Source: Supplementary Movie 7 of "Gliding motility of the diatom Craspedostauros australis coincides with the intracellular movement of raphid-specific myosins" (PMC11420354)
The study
The authors ask whether actin and myosin motors could provide the force for gliding in the raphid diatom Craspedostauros australis, a single-celled alga with a rigid silica wall. They tag actin or one of four myosins (CaMyo51A-D) with GFP and compare movement of the label inside living cells with movement of the whole cell.

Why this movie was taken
It is one of several recordings of live cells expressing CaMyo51A-GFP, filmed in different states of cell motility. Imaging is by TIRF microscopy, which shows only what lies close to the coverslip, so parts of the cell may drop out of view. Upper panel: composite of CaMyo51A-GFP (green) and chloroplast autofluorescence (magenta; two chloroplasts, also used to track the cell). Lower panel: the GFP channel alone (grey), registered by shifting and rotating each frame to remove the cell's own movement; the black borders come from this. One frame every 0.1 s, clock 0.0 to 30.0 s. Scale bar 5 µm.

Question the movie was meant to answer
How does CaMyo51A-GFP behave inside the cell, and does its behaviour bear any relation to what the cell itself is doing?

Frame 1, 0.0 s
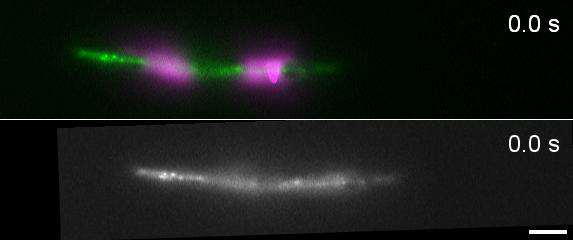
This is a single *Craspedostauros* cell, whose rigid silica wall prevents it from crawling by changing shape. In raphid diatoms, gliding depends on the raphe, a slit along the valve through which adhesive mucilage strands reach the surface. Paired actin bundles lie just inside the membrane beneath it. In the long-standing model, myosins walking on these bundles pull on membrane components linked to the strands; because the strands are stuck to the surface, the cell should slide opposite to the motors. The experiment tests one prediction of this model, that movement of CaMyo51A inside the cell should be related in direction and timing to movement of the cell.

CaMyo51A-GFP is now confined to a narrow, gently curved line about 35 µm long, running nearly the cell's length past both chloroplasts, as expected if the motor sits on the raphe-associated actin. It is unevenly distributed: several bright puncta, probably clusters of motors or motor-carrying cargo, sit in one apical arm, while the middle is more diffuse and the opposite apex is faint. That apex may hold less myosin, or may simply be tilted away from the coverslip. One frame cannot show whether the cell or the puncta are moving.

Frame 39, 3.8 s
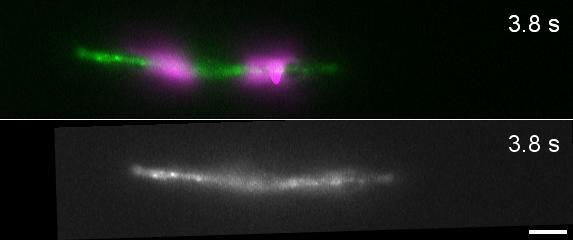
The cell is not yet gliding: both ends of the CaMyo51A-GFP line hold their place on the coverslip to within about 0.2 µm for nearly 4 s, when a gliding diatom would usually travel several micrometres. CaMyo51A is nevertheless moving inside it. In the well-labelled arm the brightest punctum creeps steadily toward the nearby apex by about 1 µm, at roughly 0.3 µm/s, while its almost equally bright neighbour stays fixed. A weaker punctum nearer the chloroplast becomes clearer and edges slightly apexward too. Because adjacent puncta separate, this is real transport along the raphe line rather than a shift of the whole cell, probably motors or motor-carried cargo walking on the actin while others stay docked.

The chloroplasts shift by about 0.3 µm, slightly more than the line's ends, and because registration follows the chloroplasts, a small slide of the whole line in the registered view is not motor transport.

Slow CaMyo51A movement without gliding means that motor travel alone does not propel the cell. In the model it would do so only when coupled to strands stuck to the glass, so these motors may be uncoupled or carrying something else.

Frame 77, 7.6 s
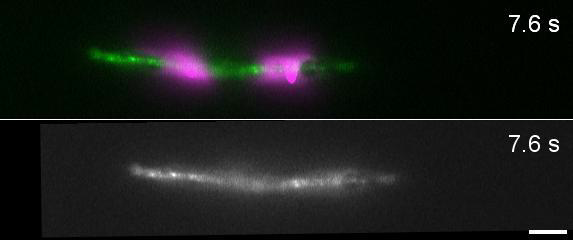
The cell has begun to move along its long axis, led by the faintly labelled apex. Both chloroplasts and both ends of the raphe line advance about 2 µm, slowly until about 5.7 s, then at roughly 0.6-1.0 µm/s. The axial path and gradual acceleration suggest gliding starting up, probably as traction overcomes adhesion and drag, although passive drift is not excluded over so short a distance.

CaMyo51A does not show an equally clear switch. Relative to the cell, the brightest punctum in the trailing arm stays almost in place, so it is mainly carried along. The punctum that had been creeping apexward slows almost to a halt as the cell starts. A weaker one nearer the trailing chloroplast does creep toward the trailing apex, the direction the model predicts for force-producing motors, but only by about 0.5-0.9 µm, less than half the distance the cell advances. A spot also sharpens beside the leading chloroplast.

Motors anchored to the glass would slip back as far as the cell goes forward, so none of these puncta behaves like one. The force could come from motors too few or dim to resolve, or from an unlabelled myosin; the sharpening spot could be clustering or a change in TIRF depth.

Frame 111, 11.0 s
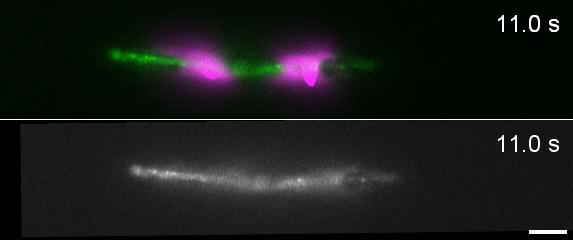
The cell keeps gliding with the faint apex leading. Both raphe-line ends and both chloroplasts advance together by about 2.6 µm, but not evenly: speed sags to about 0.5-0.7 µm/s between 8 and 9.5 s, then climbs to nearly 1.2 µm/s by the end. A continued, near-straight axial path with no reversal strengthens the case for gliding over drift, and the final rise suggests that traction is gaining on drag.

CaMyo51A shows no coordinated stream toward the trailing apex. The trailing arm's dominant punctum holds its place within the cell until about 9.9 s, then breaks into a row of weaker puncta, which could reflect cluster dispersal, motor exchange or bleaching. In the leading half, puncta move in opposite directions. The one at the leading chloroplast's inner edge edges forward by about half a micrometre. Beyond the chloroplast, a small punctum sharpens beside a rounded, unlabelled patch, possibly a vacuole or droplet, and rides with the cell, while a fainter one nearer the apex slides rearward by perhaps 0.7 µm.

Such mixed, slow travel fits individual motors or cargo working on the raphe actin better than one pool pulling the cell. Dim, fast motors within the diffuse signal could still escape detection, so this does not exclude a force-producing role.

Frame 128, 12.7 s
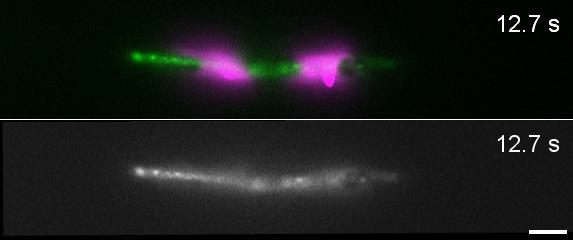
The cell glides faster, still with the faintly labelled apex leading. Chloroplasts and raphe line advance together by about 2.4 µm in 1.7 s, averaging 1.4 µm/s and quickening to about 2 µm/s at the end. Net drive is still rising, perhaps because more motors engage or adhesion resisting the cell weakens.

The visible CaMyo51A does not speed up to match. A motor coupled to a strand stuck to the glass should stay put on the surface and so slip about 2.4 µm rearward within the cell. Instead, the puncta beside the leading chloroplast and next to the rounded unlabelled patch ride along almost fixed in the cell. These clusters are therefore probably not the ones gripping the surface, though dimmer motors might be.

At the trailing apex, the terminal spot becomes more compact and brighter, with discrete puncta behind it. Rearward-delivered motors could gather there, but I cannot trace any arriving; local clustering or closer contact with the coverslip would look similar.

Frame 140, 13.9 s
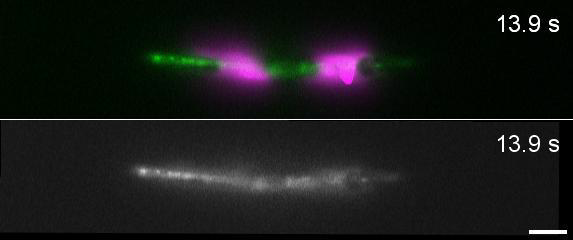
The cell's acceleration peaks and gives way to slowing. Chloroplasts and raphe line advance together by about 2.4 µm in 1.2 s, with the same apex leading, but speed crests at about 2.2 µm/s near 13.2 s and drops to about 1.5 µm/s by the end. Net drive has therefore passed its maximum, either because fewer motors pull or because newly attached strands resist.

CaMyo51A again shows no resolvable rearward stream. The punctum beyond the unlabelled patch still rides with the cell. The one at the inner edge of the leading chloroplast blurs and slides forward by nearly 1 µm, under the chloroplast, as the cell passes peak speed. It therefore moves the same way as the cell, opposite to what a surface-coupled, force-producing motor should do, and is more likely to be a cluster dispersing or cargo being carried along the actin. In the trailing arm, weaker puncta appear behind the terminal spot and their spacing changes, so this pool is being reorganised, but I cannot trace any of them steadily apexward.

The terminal spot does not keep brightening as the cell covers more ground, which weakens my earlier suggestion of rearward-delivered motors gathering there. Motors that reach the apex and are quickly released, or are too dim to resolve, remain possible.

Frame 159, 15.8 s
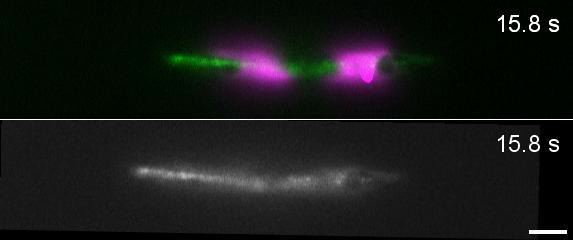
The cell keeps gliding with the same apex leading, but more slowly and unevenly. Chloroplasts and both ends of the raphe line advance together by about 2.6 µm in 1.9 s; speed falls to about 1 µm/s near 14.2 s and recovers to about 1.5-1.6 µm/s. Fewer engaged motors or more adhesion could each slow the cell, and the quick recovery suggests strands binding and releasing.

CaMyo51A is still being redistributed without a visible rearward stream. The terminal spot in the trailing arm slides inward, away from its apex, by about half a micrometre, in the direction of gliding. The separate puncta near it blend into a more continuous line, and a brighter stretch emerges about 6 µm inward, though I cannot trace where its label came from.

The punctum beyond the unlabelled patch and another near the trailing chloroplast's inner edge fade almost in place, whereas surface-anchored motors would have slipped about 2.6 µm rearward. Only a faint punctum nearer the leading apex does creep rearward, by about 0.7 µm, far too little. Exchange, dispersal or loss from the TIRF zone fits the fading better than a run, although faint motors moving within the diffuse signal remain possible.

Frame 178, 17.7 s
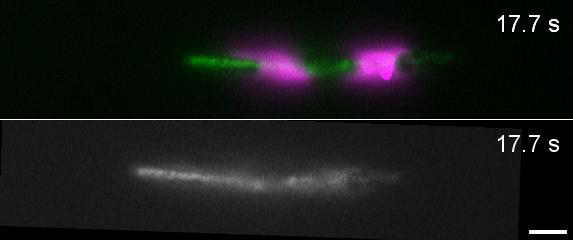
The cell loses speed throughout this stretch, still with the same apex leading. Chloroplasts and both raphe-line ends advance together by about 2.5 µm in 1.9 s, but speed declines from about 1.5 to 0.8 µm/s. A smooth decline without a jerk suggests drive fading or adhesion building up gradually, rather than a single strand catching.

CaMyo51A again forms a compact punctum near the inner edge of the leading chloroplast, about 1 µm behind the place the previous one left around 13 s. It sharpens by about 16.8 s and then keeps nearly the same distance from the chloroplast, so it is carried with the cell rather than anchored to the surface. Its appearance close to the former site suggests a favoured region for clustering or cargo docking, though the membrane may simply have come closer to the coverslip there.

In the trailing arm, the brighter stretch stays in place as it fades, leaving a more even line. In the leading arm, the punctum by the unlabelled patch, now dim, begins to edge toward the cell centre. A force-producing cluster fixed to the surface should have slipped about 2.5 µm rearward; no visible one does.

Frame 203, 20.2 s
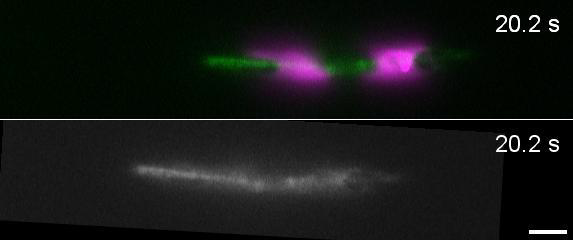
The cell slows further and then surges, with the same apex leading. It advances about 2.4 µm in 2.5 s, but unevenly: both chloroplasts and both raphe-line ends creep at roughly 0.6-0.8 µm/s until about 19.4 s, then reach nearly 2 µm/s by the end. Abrupt recovery without reversal suggests fluctuating traction, perhaps as adhesive strands let go or more motors engage.

CaMyo51A now makes its clearest runs, and they begin while the cell is slow rather than when it surges. In the trailing arm, the terminal spot breaks up and one punctum from it runs inward, away from the trailing apex, by about 1.5 µm between 17.6 and 19.5 s; another just ahead of it covers about 1 µm in under a second. Both travel forward, with the cell, the reverse of the direction expected of motors pulling it. In the leading arm, the dim punctum by the unlabelled patch moves rearward by about 1 µm. The two arms therefore carry label in opposite directions, both toward the cell centre, as expected of transport rather than of one traction stream.

The punctum near the leading chloroplast's inner edge slips rearward by only about 0.2 µm, a tenth of the cell's advance, so it is probably cargo or a docked cluster rather than a surface-coupled motor. The trailing arm looks beaded just before the surge and smoother during it, which may partly be motion blur.

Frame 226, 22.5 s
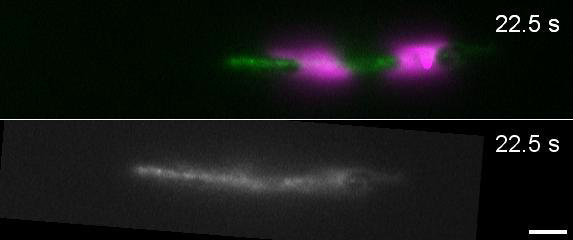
The cell's surge does not last. It keeps gliding with the same apex leading and advances about 2.8 µm in 2.3 s, but both chloroplasts and the raphe-line ends drop from nearly 2 µm/s to about 1 µm/s after 20.6 s, then quicken again near the end. Repeated changes of speed without reversal suggest that traction fluctuates while the drive keeps one direction, probably as adhesive strands bind and let go or the number of engaged motors varies.

CaMyo51A again shows no matching shift. The cluster at the leading chloroplast's inner edge lengthens and slips rearward by perhaps 0.3 µm within the cell, far less than the 2.8 µm expected of motors held to the surface. This looks more like loosening or rearrangement of a docked pool than a force-producing run. The trailing arm becomes beaded again and stays so as the cell quickens, so motion blur probably does not fully explain its earlier smoothness. I cannot trace any bead steadily toward the apex.

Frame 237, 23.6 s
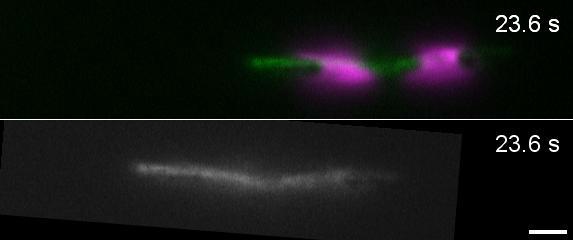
The cell breaks into its fastest glide so far, with the same apex leading. It first advances at about 1 µm/s, then accelerates from about 23.0 s. Both chloroplasts and the trailing raphe-line end gain most of the 2.9 µm after that, reaching roughly 6 µm/s, about three times the earlier peak. Such an abrupt rise fits release of adhesive strands holding the cell back, though recruitment of more motors is possible.

The leading chloroplast's bright wedge disappears and the labelled rim of the unlabelled patch fades during the speed-up. The cell may therefore be rolling or tilting slightly as its contact with the coverslip changes.

The CaMyo51A cluster at the leading chloroplast's inner edge dims but still rides with the cell, rather than slipping nearly 3 µm rearward. The trailing arm loses its beads and becomes a smoother, thinner line. At this speed, motion blur could hide fine puncta or a fast rearward stream, so I cannot tell whether the motors rearranged.

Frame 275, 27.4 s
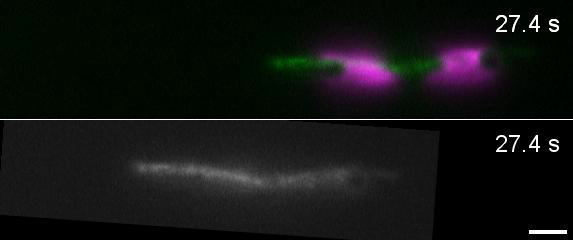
The cell brakes to a standstill and then restarts in the same direction, so the 23.6 s burst was brief. Both chloroplasts and the trailing raphe-line end average about 2 µm/s until 24.2 s while decelerating, slow progressively, and stop by about 25.6 s. They then recoil by about 0.1-0.15 µm, hover until about 27.2 s with only slight forward creep, and jump ahead by nearly half a micrometre in 0.2-0.3 s. A small backward spring, a pause and a sudden step fit elastic adhesive strands that catch, stretch and let go, although the strands are not visible and drive may also have fallen away.

CaMyo51A again does not mark the switch. The trailing arm is beaded while the cell still moves, yet fairly smooth when it nearly stops. This weakens motion blur as the main explanation for smoothness; clustering, bleaching or TIRF depth could contribute. A faint spot sharpens gradually beside the trailing chloroplast's inner edge as the cell slows and pauses, probably local clustering, and persists through the restart, so it does not switch with motion. The leading chloroplast's diffuse cluster still rides with the cell. Even near standstill, when blur is minimal, I see no coordinated CaMyo51A stream, although dim motors could escape detection.

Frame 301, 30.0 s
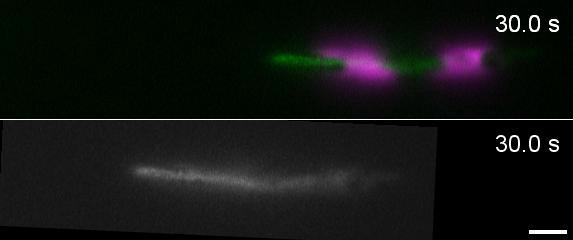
The cell stops again. The restart at 27.4 s was therefore only a brief advance, because the chloroplasts and the trailing raphe-line end add no more than about 0.2 µm by 27.8 s and then hold their axial positions. The cell has not become fully inert: by about 28.3 s the trailing arm swings sideways by perhaps 0.3-0.5 µm, while the chloroplasts' diffuse lower margins dim and the outline of the unlabelled patch weakens. A small pivot or roll about remaining adhesion points would explain this better than axial traction.

CaMyo51A stays along the raphe line, with small brightness changes in the trailing arm but no coordinated run. The dimmer leading half and the weakening of the spot beside the trailing chloroplast coincide with the swing, so they probably reflect the altered tilt, perhaps with bleaching, rather than motor redistribution.

Across this movie, visible CaMyo51A never forms a single directed stream that starts, speeds up or stops with the cell. Individual puncta do travel, at rest as well as during gliding and in both directions. That gives no support for bulk CaMyo51A transport driving this glide, though dim or fast motors, or another myosin, could still supply the force.

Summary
In the motor model, diatom myosins walk along actin bundles beneath the raphe and pull on membrane-linked adhesive strands, so the silica-walled cell slides the opposite way (PMC11962607). Here the cell rests until about 4 s, then glides about 26 µm along its long axis without turning back. Speed rises to about 0.9 µm/s by 7 s, sags to 0.5-0.7 µm/s, climbs to about 2.2 µm/s near 13.2 s, then fluctuates between roughly 0.6 and 2 µm/s. A brief burst near 23.5 s reaches about 6 µm/s. The cell stops by about 25.6 s with a tiny backward recoil, jumps forward again near 27.3 s, and holds its axial position from about 27.8 s while swinging slightly sideways. These changes probably reflect varying motor drive and strand adhesion, neither of which is visible.

CaMyo51A-GFP stays along the raphe line throughout, stronger in the trailing arm. Some puncta are fixed in the cell, while others travel 0.5-2 µm along the line, mostly at 0.1-0.3 µm/s with brief runs near 1 µm/s. Neighbouring puncta differ in speed and direction. The label also dims overall, probably through bleaching, with tilt contributing.

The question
The movie answers partly, and what it shows points to no clear relation. CaMyo51A-GFP is mobile, but not coordinated with the cell. At rest (0.0-3.8 s) one punctum creeps about 1 µm toward the apex that later trails. During gliding, puncta move both ways: forward near the leading chloroplast (12.6-13.9 s) and in the trailing arm, rearward in the leading arm. The best test is 17.7-20.2 s: while the cell advances 2.4 µm, trailing-arm puncta run forward by 1-1.5 µm, a leading-arm punctum moves rearward by about 1 µm, and one near the leading chloroplast slips rearward only 0.2 µm. A surface-coupled motor should slip rearward by the full 2.4 µm. No stream starts, surges or stops with the cell. In the companion recording of a CaMyo51B-GFP cell starting to glide, by contrast, rearward streaks appear at about 2 µm/s, close to that cell's speed, though a weaker similar pattern in the background means some of it may be optical.

This argues against the visible clusters driving the glide. A stream about a tenth brighter than the surrounding label should have been detectable here; a fainter one could be missed. Bleaching and tilt confuse brightness, and one cell without directional reversals cannot test directional coupling.

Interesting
1. The cell surges and stalls without turning back, and near 25.7-26.0 s it recoils by about 0.1-0.15 µm before jumping forward again. Elastic adhesive strands may catch, stretch and release while motor drive keeps one direction. The speed changes are certain; the cause is not. Traction-force or interference-reflection imaging with labelled mucilage, on surfaces of differing adhesiveness, could separate adhesion from drive.

2. CaMyo51A puncta in both arms head toward the cell centre at 17.6-20.5 s, and a punctum re-forms about 1 µm from one that left the leading chloroplast's inner edge earlier. This could be cargo transport toward a docking region rather than traction. Confidence is moderate for the movement and low for the function. Single-molecule tracking or FRAP, with a membrane marker as depth control, would test it.

3. The CaMyo51A line is brighter in the arm that later trails, even at rest. Motor distribution could mark cell polarity, but tilt explains this equally well and confidence is low. Ratio imaging against a uniform raphe or membrane marker, through several reversals, would show whether the asymmetry is real and switches with direction.

